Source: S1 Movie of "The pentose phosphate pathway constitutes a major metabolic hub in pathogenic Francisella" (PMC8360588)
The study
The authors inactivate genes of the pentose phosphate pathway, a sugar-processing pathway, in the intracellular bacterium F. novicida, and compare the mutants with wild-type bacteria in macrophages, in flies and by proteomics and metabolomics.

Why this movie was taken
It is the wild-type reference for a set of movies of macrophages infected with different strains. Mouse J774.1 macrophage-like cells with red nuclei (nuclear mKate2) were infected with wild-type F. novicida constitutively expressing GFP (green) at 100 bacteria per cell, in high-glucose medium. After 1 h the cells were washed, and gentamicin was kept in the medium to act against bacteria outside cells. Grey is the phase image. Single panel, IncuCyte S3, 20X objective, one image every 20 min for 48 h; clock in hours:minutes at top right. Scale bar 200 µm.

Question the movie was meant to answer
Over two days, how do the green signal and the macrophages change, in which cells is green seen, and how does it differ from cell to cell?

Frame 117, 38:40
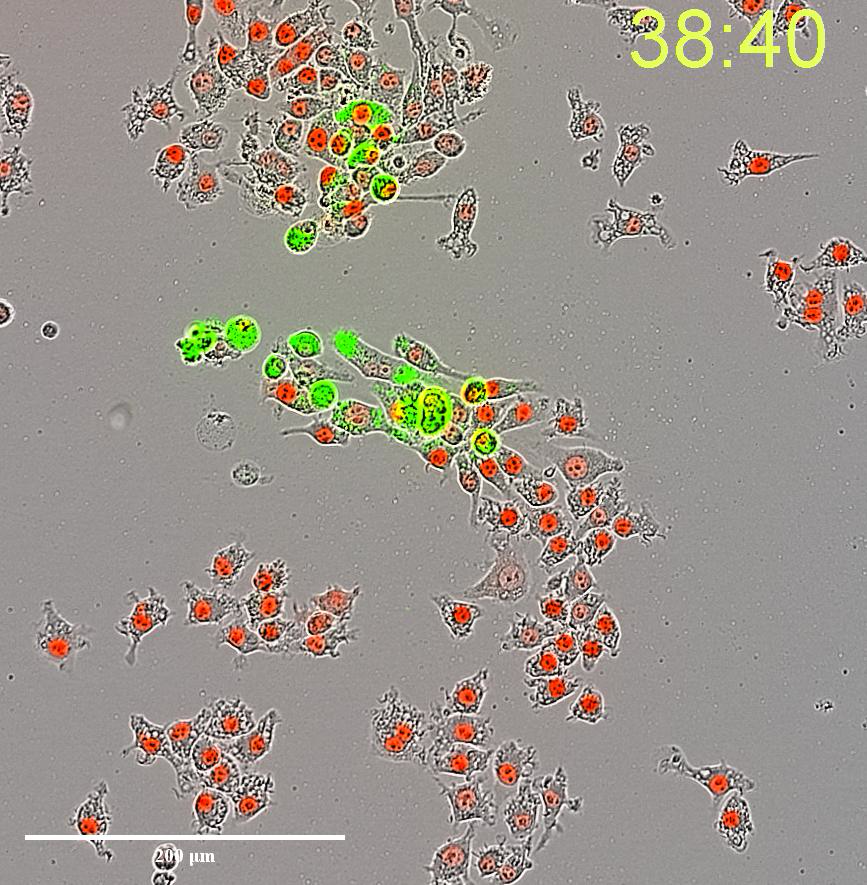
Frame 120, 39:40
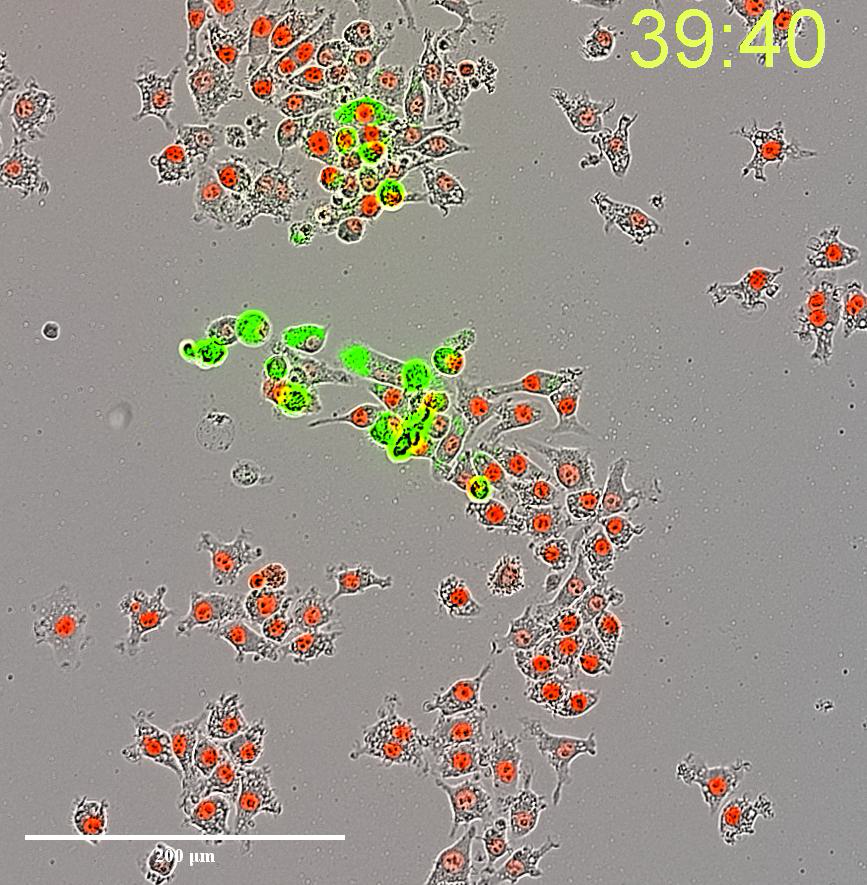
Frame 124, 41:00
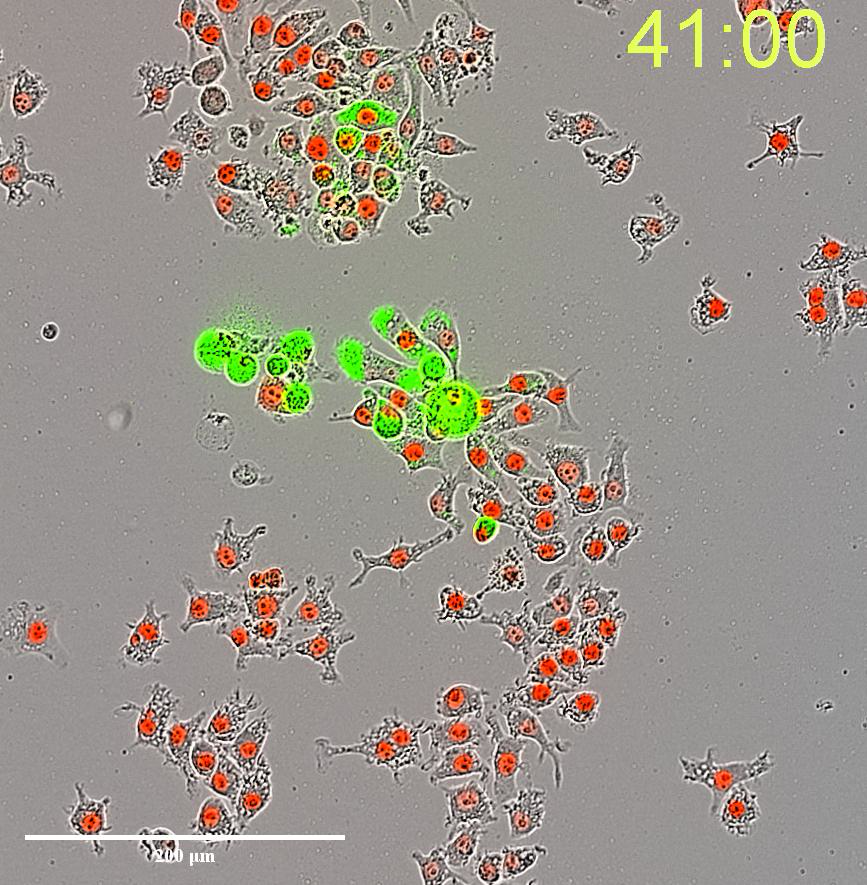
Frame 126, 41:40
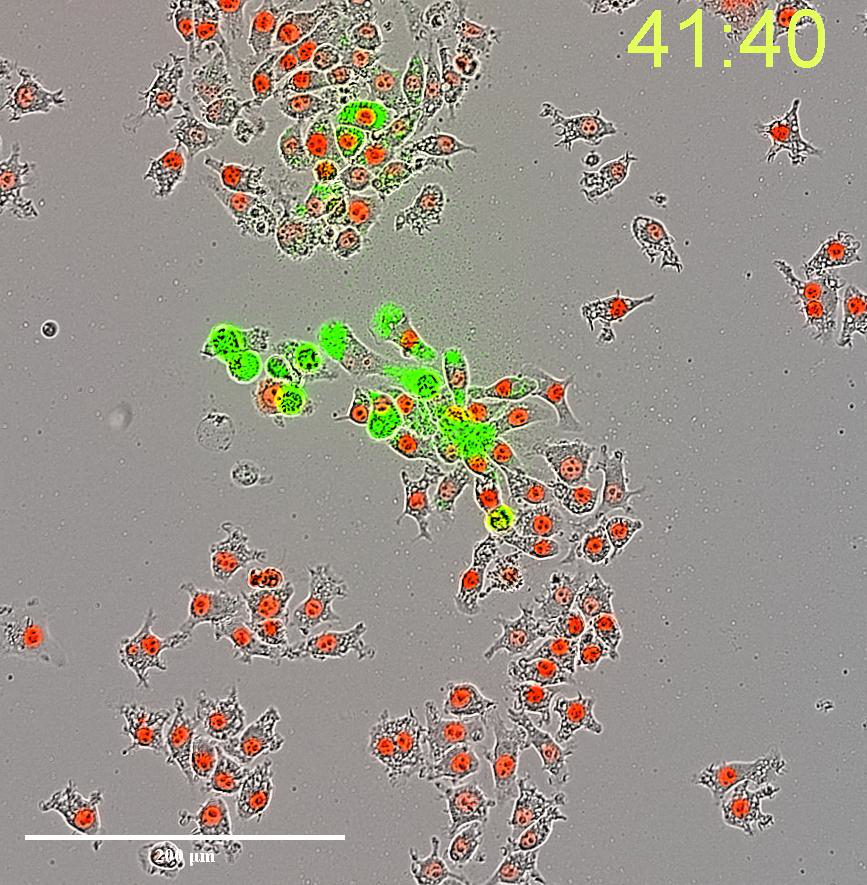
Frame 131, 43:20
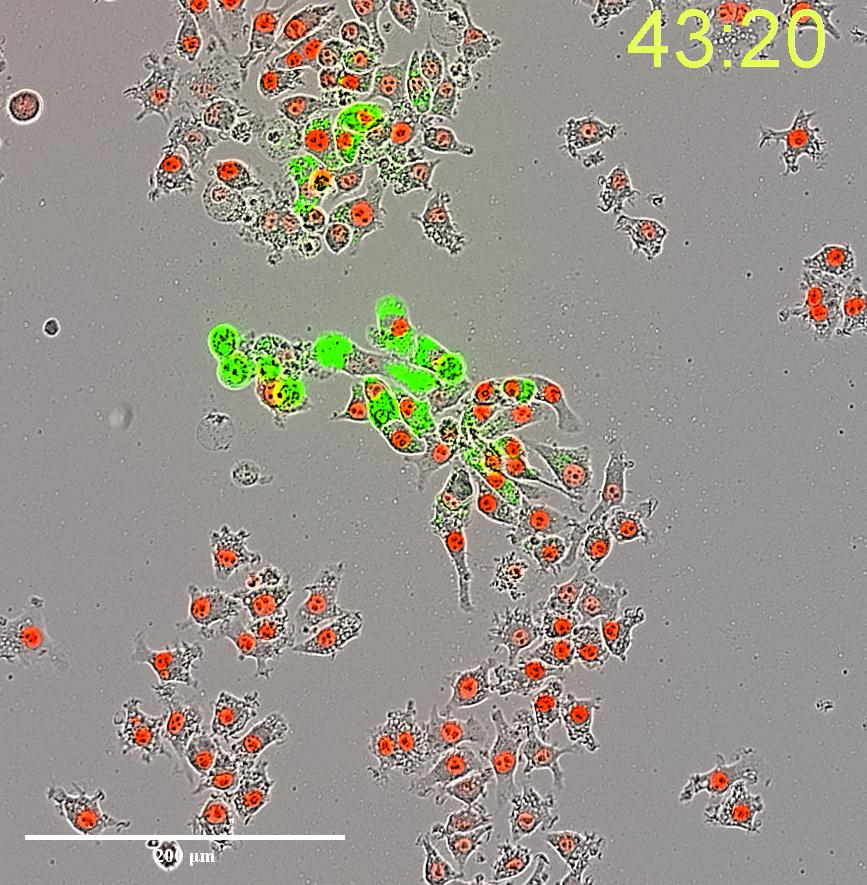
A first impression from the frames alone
Dense bacterial GFP is held at cell poles with sharp boundaries, in one cell at both ends with the nucleus between. One macrophage apparently keeps a dense GFP block at one end and a pale, GFP-poor region with its nucleus at the other from 38:20 to 48:00. A second shows the same arrangement at 41:00-43:40, and a third looks bipolar, with GFP blocks on both sides of one nucleus. Free cytosolic growth might be expected to fill the whole cell, as it does in the spheres. Polar packing could come from confinement in a large vacuole, a cohesive bacterial mass, cytoskeletal exclusion, or a corpse held at the cell end. These hosts stay spread for hours, so confinement might go with longer survival, although the one above the central group later swells. None of the notes follows this persistence.

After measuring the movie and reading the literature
Bacteria fill cell ends, sparing the nucleus
In eleven hand-picked, stretched-out infected macrophages the bacteria packed beside the nucleus, on one side or both, and left the middle of the cell clear for a time; most of these cells later rounded up or swelled.

What cannot be tested comes first. The movies carry no membrane, vacuole or actin marker and the green is clipped, so neither the cause of the packing nor its effect on survival can be settled.

The pattern itself is there. In the wild-type movie an elongated macrophage holds a dense green block at its left end in all 31 frames from 38:00 to 48:00, growing from about 200 to 350-400 square micrometres beside a pale middle. In two late frames the fixed-line measurement misses the gap, although the images show it. The green body on its right may be another cell. A second cell has green mainly at one end for about four hours and then becomes a filled sphere. A third has green on both sides of one nucleus for 6.7 hours, both sides brightening together. Two-sided packing is thus secure in one of the three.

I followed 11 hand-picked spread cells by eye: three wild type, six ΔtalA, one ΔrpiA, one Δrpe. All had green beside a paler nuclear zone, 8 on both sides. This is a chosen set and not a frequency. An automated count finds one-sided green common (4/13, 9/15 and 8/13 nuclei in late wild-type frames) but two-sided green in only 2/13, 2/15 and 2/13. ΔtktA was not testable.

The ΔrpiA cell is the clearest sequence: two patches of equal area grow, meet around the nuclei as the cell shortens, and end in a green sphere. I infer that bacteria grow as local, poorly mixing masses and that the nucleus and vesicle-rich centre divide a thin cell. Evidence against a simple version: cell 1's pale zone is wider than its nuclei, and the distance profile is mixed, with late wild type rising away from the nucleus and early sets falling. The paper's confocal puts wild type below 10% LAMP-1 positive at 10 and 24 h, against a vacuole, but not at 38-48 h; its 24-h cell shows a near-complete ring.

Longer survival is not supported: of 11 cells, 7 became spheres, 1 rounded, 1 lost an end and probably swelled, and 2 stayed spread.

The source paper does not describe this. Nearest is the same group's later report of bacteria gathering at contact sites. What remains new is hours-long packing beside the nucleus, also at free ends. One ΔtalA cell of 11 seems to lose a packed end as a nucleus-free sphere, a lead only.

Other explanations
1. Blocks are neighbours or corpses against the cell. Needed test (membrane label) cannot be run. Against it by eye: in cell 3, the ΔrpiA cell and several ΔtalA cells the green grows and moves within the host outline. For it: cell 1's right block is ambiguous. 12% as the general account.
2. One large late vacuole. Needed test (LAMP1/LC3 at 38-48 h) cannot be run. Against: two separate masses in one cell, later merging around the nucleus; LAMP-1 below 10% to 24 h in the paper; FCV-like bodies in <1% of 1,300 LVS macrophages. 8%.
3. Bacteria drawn to contact sites, as the same group later described. Cell 1's left end and one ΔtalA end face open space for long periods; contact was not scored in the other cells. 10%.
4. Display saturation alone. Sharpens edges but does not make a near-background gap. 5%.
Survival claim (polar packing prolongs life): not supported. Of the 11 cells, 7 became filled or swollen spheres (WT cell 2, ΔrpiA, 5 ΔtalA), 1 rounded (Δrpe), 1 lost an end and then probably swelled (ΔtalA), and 2 stayed spread to the end (WT cells 1 and 3). No diffuse-GFP comparison group was timed, and clipped GFP prevents load matching.

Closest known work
Nearest: PMC10987565 (opened by passages; its videos not seen): same group, bacterium, cell line and microscope; bacteria concentrate near the membrane at the contact in 'kiss and run' transfer, filled cells explode. Same: uneven bacterial position in living J774. Left as new: masses beside the nucleus for hours, on one or both sides, also at free ends, before swelling.
PMC7374111 (opened): LVS masses largely cytosolic, FCVs rare; bacteria fill the cytosol, then move to the perimeter as the cell rounds. Same: cytosolic masses, rearrangement on rounding. Differs: strain, primary macrophages, no one-/two-ended stage before rounding in the passages read.
PMC4786427 (opened by passages): cell-to-cell transfer from live donors; no such packing in passages read.
PMC6499538 (not opened; abstract opening only).
Searches 25, 27 and 39 found nothing on end packing or shedding of a packed cell end; they cover titles and abstracts only.

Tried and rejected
Areas in a check: wrong scale bar (155 px), redone in a check. Cell 1 as proven two-ended: dropped. 'No preference for the periphery': dropped as a general claim, since the distance profile is mixed and late WT rises with distance. Two-ended packing as the usual state: against the count. Δrpe binucleate cell as a second example: green sparse and partly outside the obvious cell body; Δrpe before frame 125 has only 93 green pixels. Polar packing as protective: not supported. Load-matched survival test: not possible with clipped GFP.

